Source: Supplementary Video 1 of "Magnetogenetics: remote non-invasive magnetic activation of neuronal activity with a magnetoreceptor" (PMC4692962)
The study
The authors express a pigeon homologue of the iron-sulfur cluster assembly protein Isca1 (called MAR), a candidate magnetoreceptor, in cultured cells, neurons and C. elegans, and test what an external magnetic field does to them.

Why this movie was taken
It belongs to the first test, in HEK-293 cells co-transfected with MAR and the calcium indicator GCaMP6s (brighter when intracellular calcium rises). The 35-mm dish sits in a home-made generator with two pairs of electric coils, giving at most about 1 mT at the dish centre and about 2.5 mT at its edge. One panel shows the relative fluorescence change (ΔF/F0) as a heat map, dark blue 0 to dark red 3. Imaging was on an upright microscope with a 40X water-immersion objective. Scale bar probably 50 µm, as in the matching figure. Frame interval and the moment of field switching are not known; no clock is visible in the two frames seen.

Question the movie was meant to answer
Does GCaMP6s fluorescence in these cells change when a magnetic field is applied, and if so in which cells, when and by how much?

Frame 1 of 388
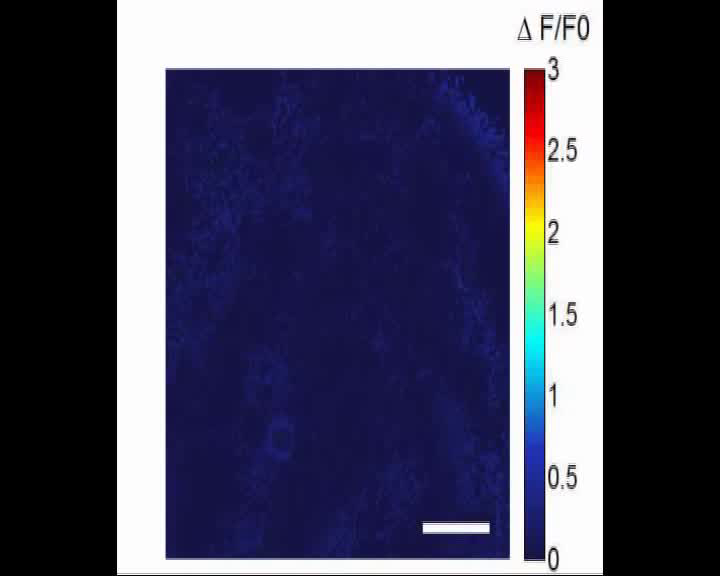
HEK-293 cells, a human embryonic kidney line, are here sitting close to their calcium baseline. Such cells normally hold cytosolic calcium near 100 nM, far below the level outside, because pumps in the plasma membrane and endoplasmic reticulum export or store what leaks in. Channel opening or store release can therefore raise it quickly. GCaMP6s reports such a rise: calcium-bound calmodulin wraps its partner peptide and makes the fluorophore brighter, with a slow decay that outlasts brief events. The cells also carry MAR, whose Isca1 relatives help assemble iron-sulfur clusters, mainly in mitochondria. The experiment asks whether a field of about a millitesla acts through MAR to raise calcium; how it could do so is not established.

Nearly all of the field reads close to zero ΔF/F0, with weak patches well under about 0.5. One faint ring, roughly 20 µm across, is probably a cell whose indicator is kept out of the nucleus. The weak band near one margin could be a small calcium difference, slight movement of a cell edge, or noise where F0 is low. Because ΔF/F0 removes resting brightness, quiet transfected cells are almost invisible, so this frame cannot show how many express GCaMP6s or MAR, nor whether the field is on.

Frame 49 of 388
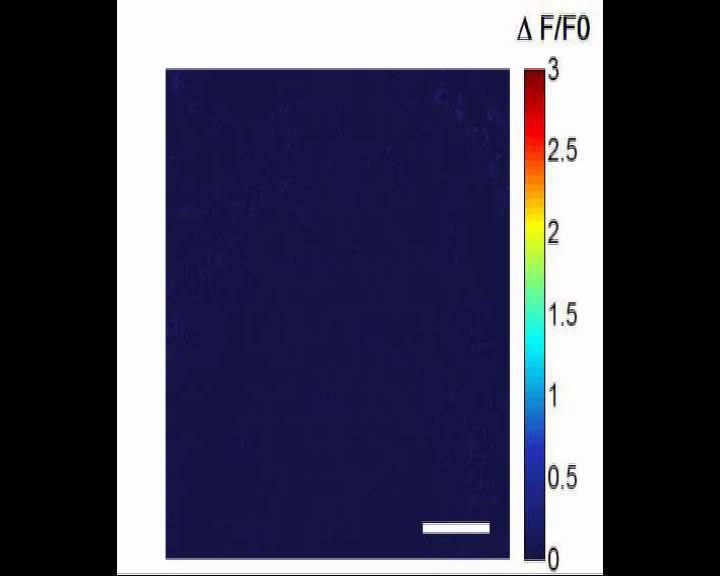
The HEK-293 cells remain at rest, and none shows a calcium rise in this stretch. The small GCaMP6s signals present at the start fade together toward zero: the ring-shaped cell is lost by about the middle of the interval, and the band at the margin weakens later, leaving only traces. Random noise alone now looks a poor explanation for those patches, since they hold their places and decline steadily.

A shared, gradual fade across separate cells is not what independent calcium spikes would give. The cells may be pumping out a slight calcium excess left by handling or the onset of illumination, but bleaching or a slow focus drift could produce the same decline, especially if F0 was taken from around these later frames. Any fall below F0 would also be hidden, because the scale stops at zero.

The cells thus provide a quiet baseline for judging later rises, though whether the field is on remains unknown.

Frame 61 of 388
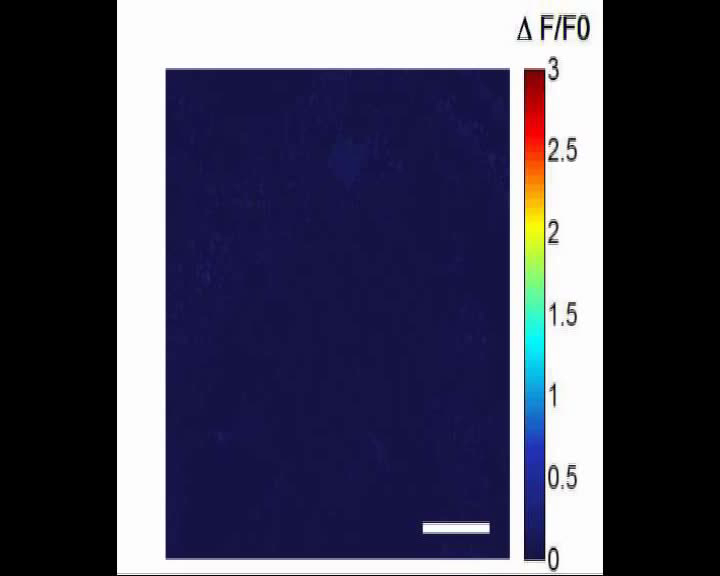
One HEK-293 cell is probably starting to raise its calcium while its neighbours stay at baseline. A compact patch about 25-30 µm across, the size of one spread cell or a tight pair, is barely detectable early in the interval. It then strengthens in place to only about 0.1 ΔF/F0, roughly ten times the flicker of quiet areas but a very small part of the 0-3 scale.

The rise builds over several frames, and the whole patch brightens with no wavefront visible. Calcium entry or store release is probably just outpacing the pumps, with GCaMP6s's slow response smoothing the onset. The patch is filled rather than ring-shaped, perhaps because the cell is rounded or its light is blurred over the nucleus.

Bleaching cannot produce this increase, though a cell lifting into focus could. HEK-293 cells expressing GCaMP6 without any MAR can also show sporadic calcium rises (PMC5352684), so without the field timing one weak responder cannot be credited to MAR. Fainter specks elsewhere do not yet exceed flicker.

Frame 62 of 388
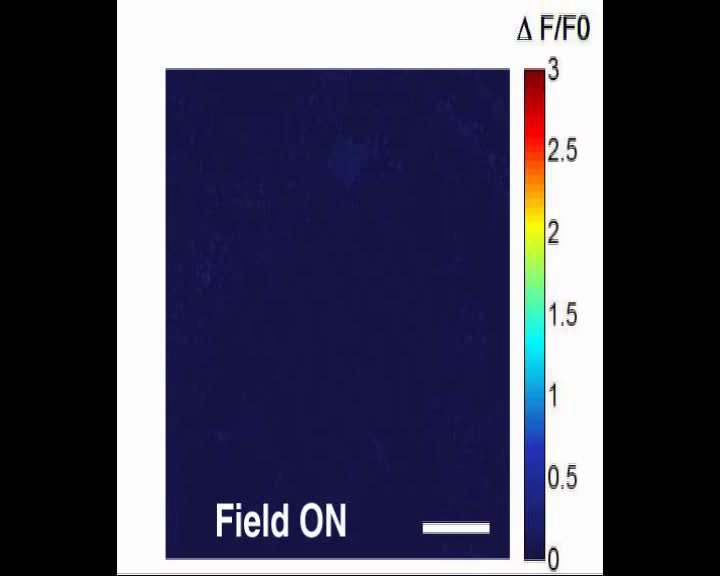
The HEK-293 cells are now marked as entering the magnetic field, but none has yet changed its calcium. The "Field ON" label first appears in this frame, while the GCaMP6s pattern matches the one before it. The lack of an instant response says little about MAR: calcium must first enter or leave stores faster than pumps clear it, and GCaMP6s then typically takes a fraction of a second or more to brighten. The two frames may even show the same acquired image.

The label settles the earlier uncertainty about field timing: if it is accurate, the first 61 frames are the field-off baseline. The one weakly active cell therefore began its rise before the field and was probably spontaneously active or shifting in focus. If it climbs further, that alone will not be clean evidence for a field effect; new rises in cells that were quiet until now would be more informative.

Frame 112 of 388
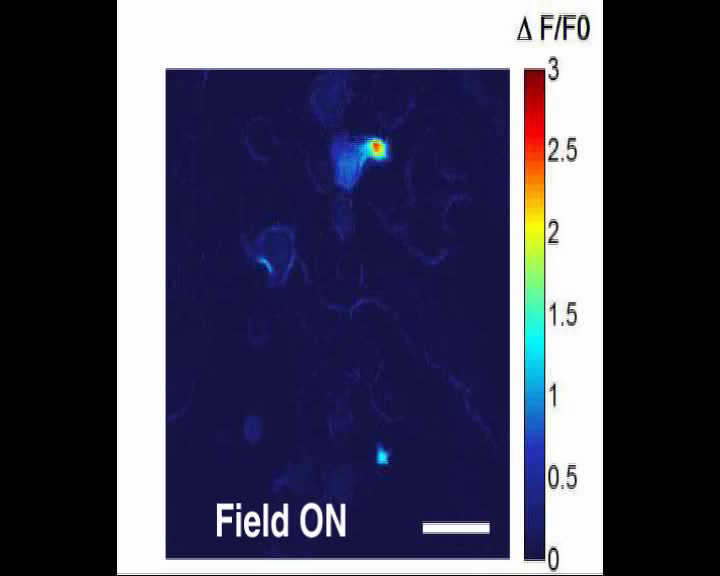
Several HEK-293 cells now raise their GCaMP6s signal under the field, some slowly and nearly together, others abruptly. The cell already rising before the field climbs faster than before. Beside it a compact body about 15 µm across, probably a small rounded cell or a bleb, jumps from near baseline at frame 91 to about 2.5 by frame 95, peaks near 3 and eases by 112. Such a jump fits calcium entry or store release outrunning the pumps. The larger neighbour meanwhile brightens to about 0.7-1, most on the facing side, so calcium or a messenger may be spreading between them, though optical blur could contribute. Another small spot reaches about 1 by frame 112.

At least three separate spread cells also leave baseline within roughly 10-25 frames of the label and reach only about 0.2 by frame 112. Cells quiet before the field have thus joined in, as a field effect would predict, but the timing alone does not show MAR is responsible. Thin outlines also emerge around many cells, and one edge forms a crescent near 1. Slight movement, swelling or focus change would raise ΔF/F0 at such low-F0 margins without any calcium change.

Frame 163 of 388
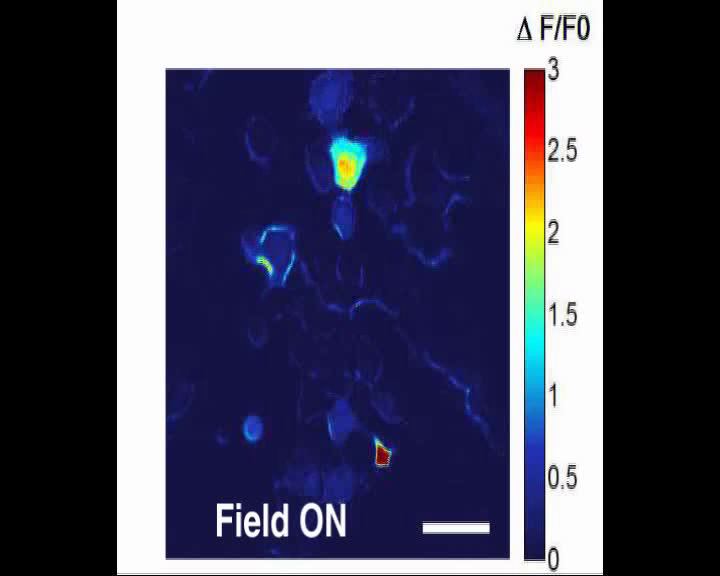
The HEK-293 cells now show separate calcium time courses, one transient and others sustained. The compact body stays near 2.3 until about frame 121, then falls to roughly 0.7 by 137 and about 0.3 by 163, as expected if pumps clear calcium once entry or release subsides, though leaving the focal plane could also dim it. Its larger neighbour meanwhile climbs steadily from about 0.8 to near 2, highest in its middle. Its margin facing the body fell from about 1.2 to 0.9 as the body dimmed while its middle kept rising, so scattered light from the body explains much of the earlier facing-side gradient. A triggering signal may still have passed, but the neighbour sustains its own rise.

The small distant spot reaches the top of the scale by about 129 and stays there. Lasting entry or calcium overload in a damaged cell could do this; clipping hides its true course.

Several oval cells brighten slowly, but outlines and the crescent strengthen too, so a focus change or swelling may contribute. Uniform drift would hardly explain the opposing neighbours, yet MAR's role remains untested here.

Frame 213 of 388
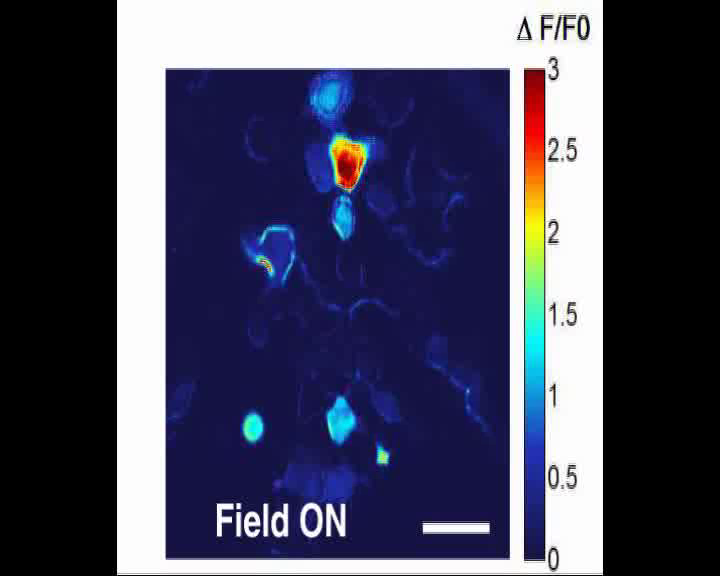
More HEK-293 cells now enter a slow, sustained calcium rise, with entry or store release probably staying slightly ahead of the pumps. The large neighbour climbs to about 3 at its centre, where clipping begins. The cells just above and below it reach about 1, the separate round cell about 1.4, and the oval cell near the small spot about 1.2. Several of these rises steepen after about frame 188, and a fainter oval body emerges along its flank. Another nearby cell behaves differently: it brightens between about frames 176 and 189, to about 0.9 at one edge but 0.3 overall, then starts to fade, perhaps a small local calcium transient or a shift of that edge.

Because distant cells rise together, a shared drive is plausible, beyond any local spread: the field, a released messenger such as ATP, or accumulated light stress. Most outlines change little while cell interiors brighten severalfold, so drift explains these bodies less well than before, though the crescent still strengthens slightly.

The small spot shrinks and falls to about 1.6 by frame 213. My earlier idea of lasting overload is weakened; pumps may be clearing its calcium, but indicator leaking from a damaged cell would also dim it.

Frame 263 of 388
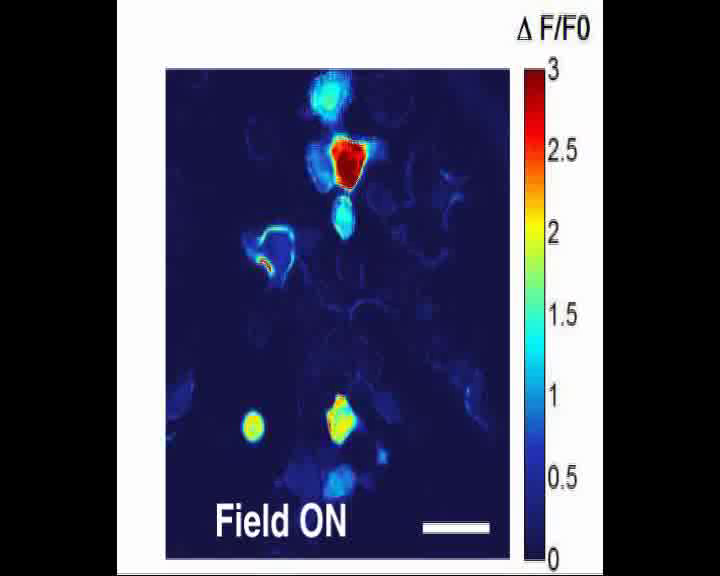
The responding HEK-293 cells keep gaining calcium under the field, without visible oscillation or recovery, so entry or store release probably still exceeds pumping. The round cell and the distant oval cell climb from about 1.1-1.4 to nearly 1.9, and the cell above the large responder reaches about 1.3. The cell below it gains slightly less. The large responder is now mostly near the top of the scale, so clipping hides any further rise at its centre. The compact body beside it, near 0.3 at frame 163, has climbed again to about 0.7; light from its neighbour may add to this, but the neighbour's other margin is far dimmer at the same distance.

Recruitment also continues: the cell flanking the large responder nearly doubles to about 0.9, and one near the lower margin climbs from about 0.5 to 0.9, somewhat more of it after frame 238. Several thin outlines fade meanwhile and the crescent barely changes, which further separates the interior rises from edge movement.

The small spot keeps dimming to about 0.8, so it does not share the sustained drive at this stage. A slow rise in cytosolic pH could also brighten GCaMP6s, and without field-off recovery or MAR-free cells, the cause stays open.

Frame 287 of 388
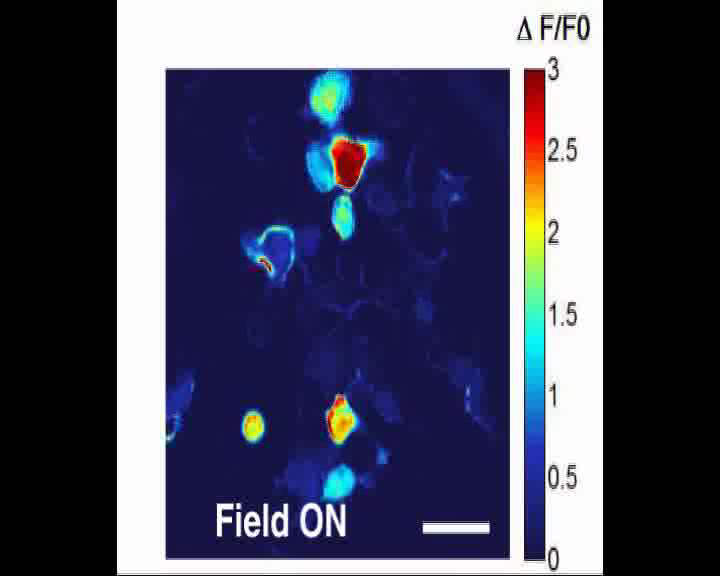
The responding HEK-293 cells continue their slow calcium rise, but they are no longer gaining at the same pace. Cells that started later gain most in proportion: the one near the lower margin climbs from about 0.9 to 1.3, the one flanking the large responder reaches about 1, and a faint body beside the cell with the crescent nearly doubles to about 0.4. The cell below the large responder reaches about 1.5. The round cell adds little, nearing 2, as if entry or release is coming closer to balance with pumping. GCaMP6s nearing saturation could also flatten it, and at a different ΔF/F0 in each cell, because F0 depends on resting calcium.

The distant oval cell rises unevenly, to about 2.1 inside but about 2.3-2.4 and more at its tip and one flank. Local entry there is possible, but calcium differences within a cell usually even out quickly, so a slight shape change over low-F0 margins is likelier. The crescent and most other outlines show no consistent trend, and the cells hold their positions, which argues against whole-field sideways drift.

No cells step up together, so the field's role stays unresolved.

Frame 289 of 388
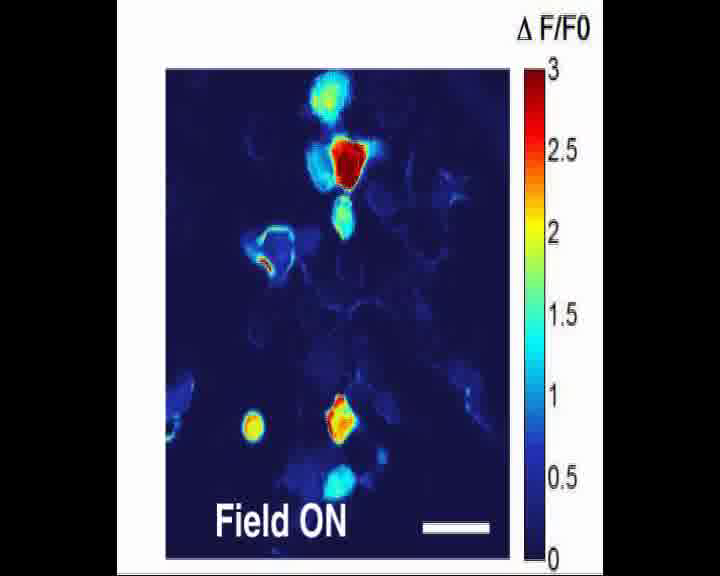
The HEK-293 cells hold their raised calcium without a clear change over these two frames, and the field is still marked on. The large responder stays near the top of the scale, the round cell at about 2, and the cells above and below the large responder at about 1.5-1.6. Entry or store release and pumping therefore differ too little to shift GCaMP6s this quickly, as expected for slow, sustained rises rather than spikes. The distant oval cell keeps its higher tip and flank, so that unevenness is not single-frame noise, though this does not separate local calcium from a shape change.

Only the faintest patches and some outlines differ, some weaker and some sharper, mostly by about 0.1, which is probably flicker or video compression. The severalfold rises inside cells far exceed such differences and remain the stronger evidence for calcium.

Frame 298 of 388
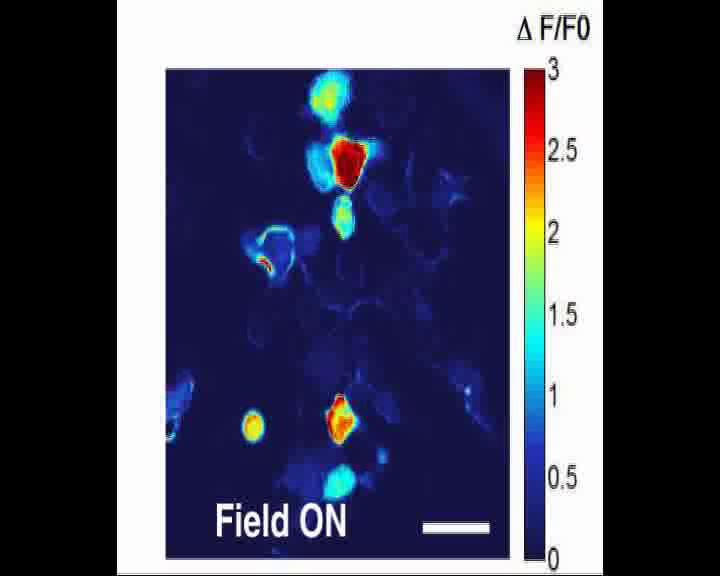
The HEK-293 cells are still creeping upward under the field, so calcium entry or store release probably stays only slightly ahead of pumping. The distant oval cell rises throughout: its interior goes from about 2.1 to 2.2, while its brighter tip and flank gain at least as much, to about 2.5-2.6. A rise through the cell body fits cytosolic calcium better than edge movement alone, although the persistent gap leaves room for a shape change that exaggerates the rim.

The cell cut off by the field's edge gains most in proportion, from about 0.5 to 0.6-0.7 inside. The cells above and below the large responder gain somewhat less than 0.1, steps close to flicker that run in the same direction as the longer trend. The round cell stays near 2, consistent with a balance between supply and removal or with GCaMP6s nearing its limit.

No new cell clearly joins and none recovers. With the field still on, this slow climb cannot separate a continuing field effect from a drive that would persist without it.

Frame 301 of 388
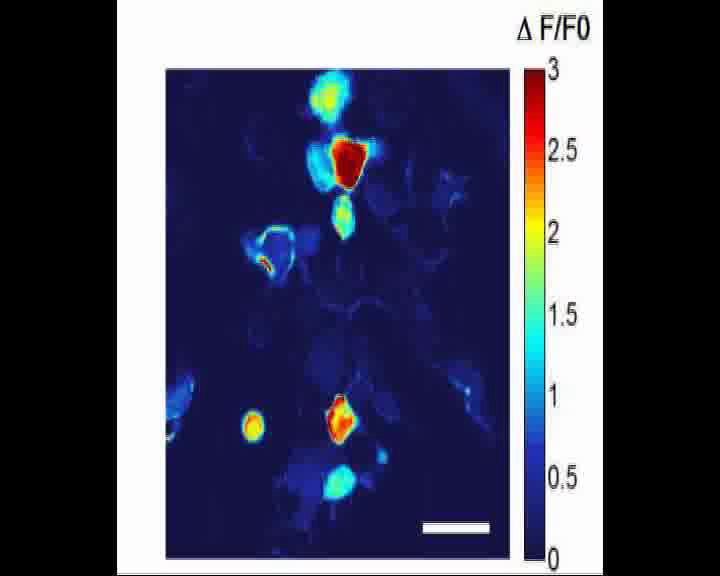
The HEK-293 cells have now apparently just left the magnetic field: the "Field ON" label is still present one frame earlier and is gone here. Their calcium has not yet fallen. The large responder stays near the top of the scale, the round and distant oval cells stay at about 2-2.3, and the cells above and below the large responder hold near 1.7. The remaining differences are about the size of flicker. The faint extensions below the cell near the lower margin were hidden by the label, so they are not new responses.

Persistence at this first unlabelled frame does not argue against a field effect. Even if field-driven entry stopped at once, pumps would still have to clear the excess and GCaMP6s would release calcium slowly. The compact body lost about two-thirds of its signal in about 16 frames, a rough guide to how quickly a fall could appear if clearance caused it. A shared decline from here would support field dependence; continued climbing would favour a self-sustaining drive or light stress.

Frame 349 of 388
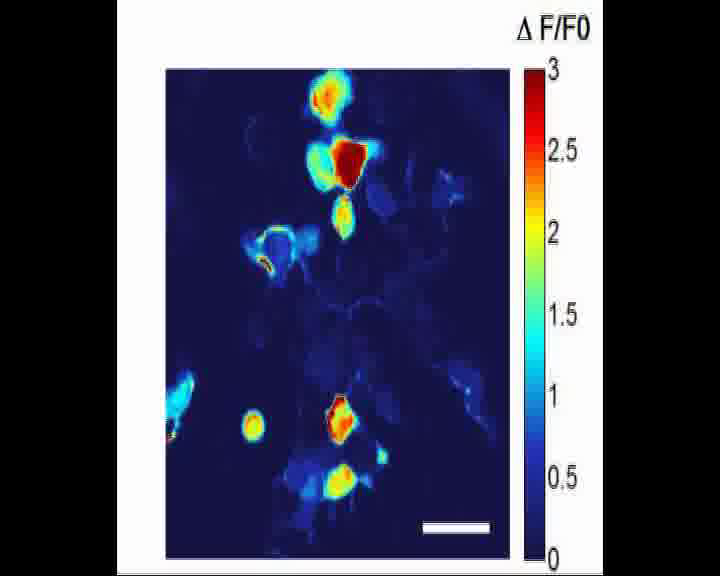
Most HEK-293 cells keep raising their calcium after the field is apparently switched off, so their climb does not need a continuing field if the missing label is accurate. The cell near the lower margin rises from about 1.45 to 1.95, the one above the large responder from about 1.7 to 2.1, and the one cut off by the field's edge from about 0.7 to 1.1. Some of these cells climb slightly slower than before and others slightly faster, with no shared change of pace. The distant oval cell is the exception: it had been gaining about 0.1 every 10 frames, stops at about 2.26 close to the loss of the label, and slips by nearly 0.1. The round cell, already flattening, slips as little. Lost field-driven entry could do this in those two, but so could GCaMP6s nearing its limit or pumps catching up.

No shared decline appears over 48 frames, three times what the compact body needed to lose most of its signal. Self-sustaining entry, impaired pumping or accumulated light stress is therefore more plausible for most cells, though a field-triggered change that outlasts the field remains possible.

The small spot recovers from about 0.9 to 1.4, so its earlier dimming alone did not exclude it from the shared drive.

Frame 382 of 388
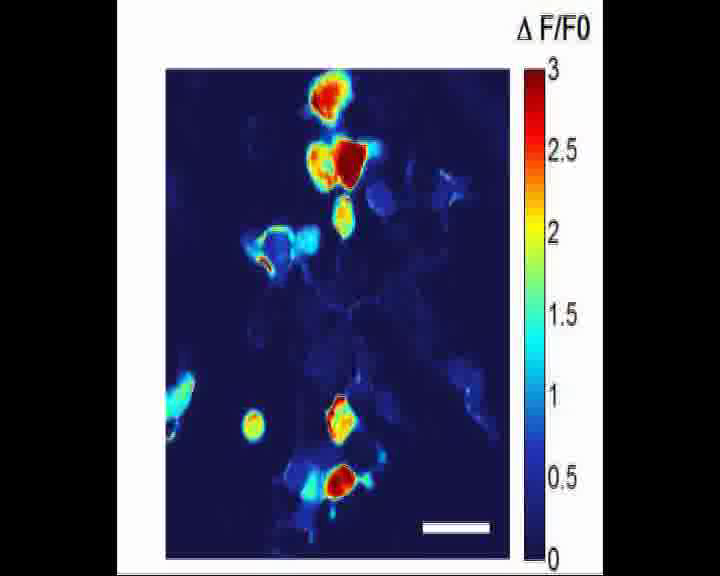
The HEK-293 cells now follow separate calcium courses: late responders still climb while two early ones keep slipping, some 50-80 frames after the field label vanished. The cell near the lower margin jumps from about 2 to 2.6 by frame 365, faster than before, then slows near 2.8, while its neighbour rises with it from about 0.9 to 1.4 and short extensions brighten. Calcium or a messenger may be passing between them, or all may share one drive. The cell above the large responder climbs from about 2.1 to 2.5. The cell flanking it climbs from about 1.6 to 2.1, leaving a dimmer centre that probably marks its nucleus, where GCaMP6s is usually sparse.

The distant oval cell's interior falls from about 2.2 to 2.0, the round cell from about 2.0 to 1.9, and the small spot fades again to about 0.8. Pumps may be overtaking calcium supply there, though bleaching could contribute, so a steady balance no longer fits the oval cell. Such mixed directions show no shared recovery from field removal; each cell's own state seems to set its timing.

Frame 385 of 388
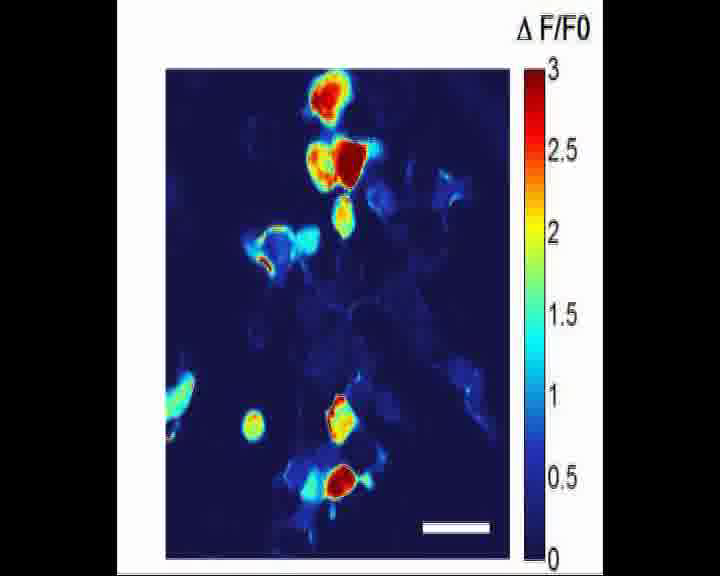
The HEK-293 cells hold their raised calcium, with no clear rise or fall over these three frames. The large responder and the cell near the lower margin stay near the top of the scale, and the cell flanking the large responder keeps its dimmer, probably nuclear, centre near 2. The round and distant oval cells stay at about 1.8-2.0, so their recent decline is too slow to stand out over this interval. Calcium supply and removal therefore remain close to balance in most cells, unless GCaMP6s is near its limit.

The small spot dims by about 0.1, in line with its earlier fade but close to flicker.

More than 80 frames after the field label vanished, most responders are still far above baseline. The movie thus shows calcium beginning to rise mainly during the marked field period but not reversing when it ends. Without MAR-free or field-free cells, it cannot separate a lasting field-triggered change from spontaneous activity or accumulated light stress.

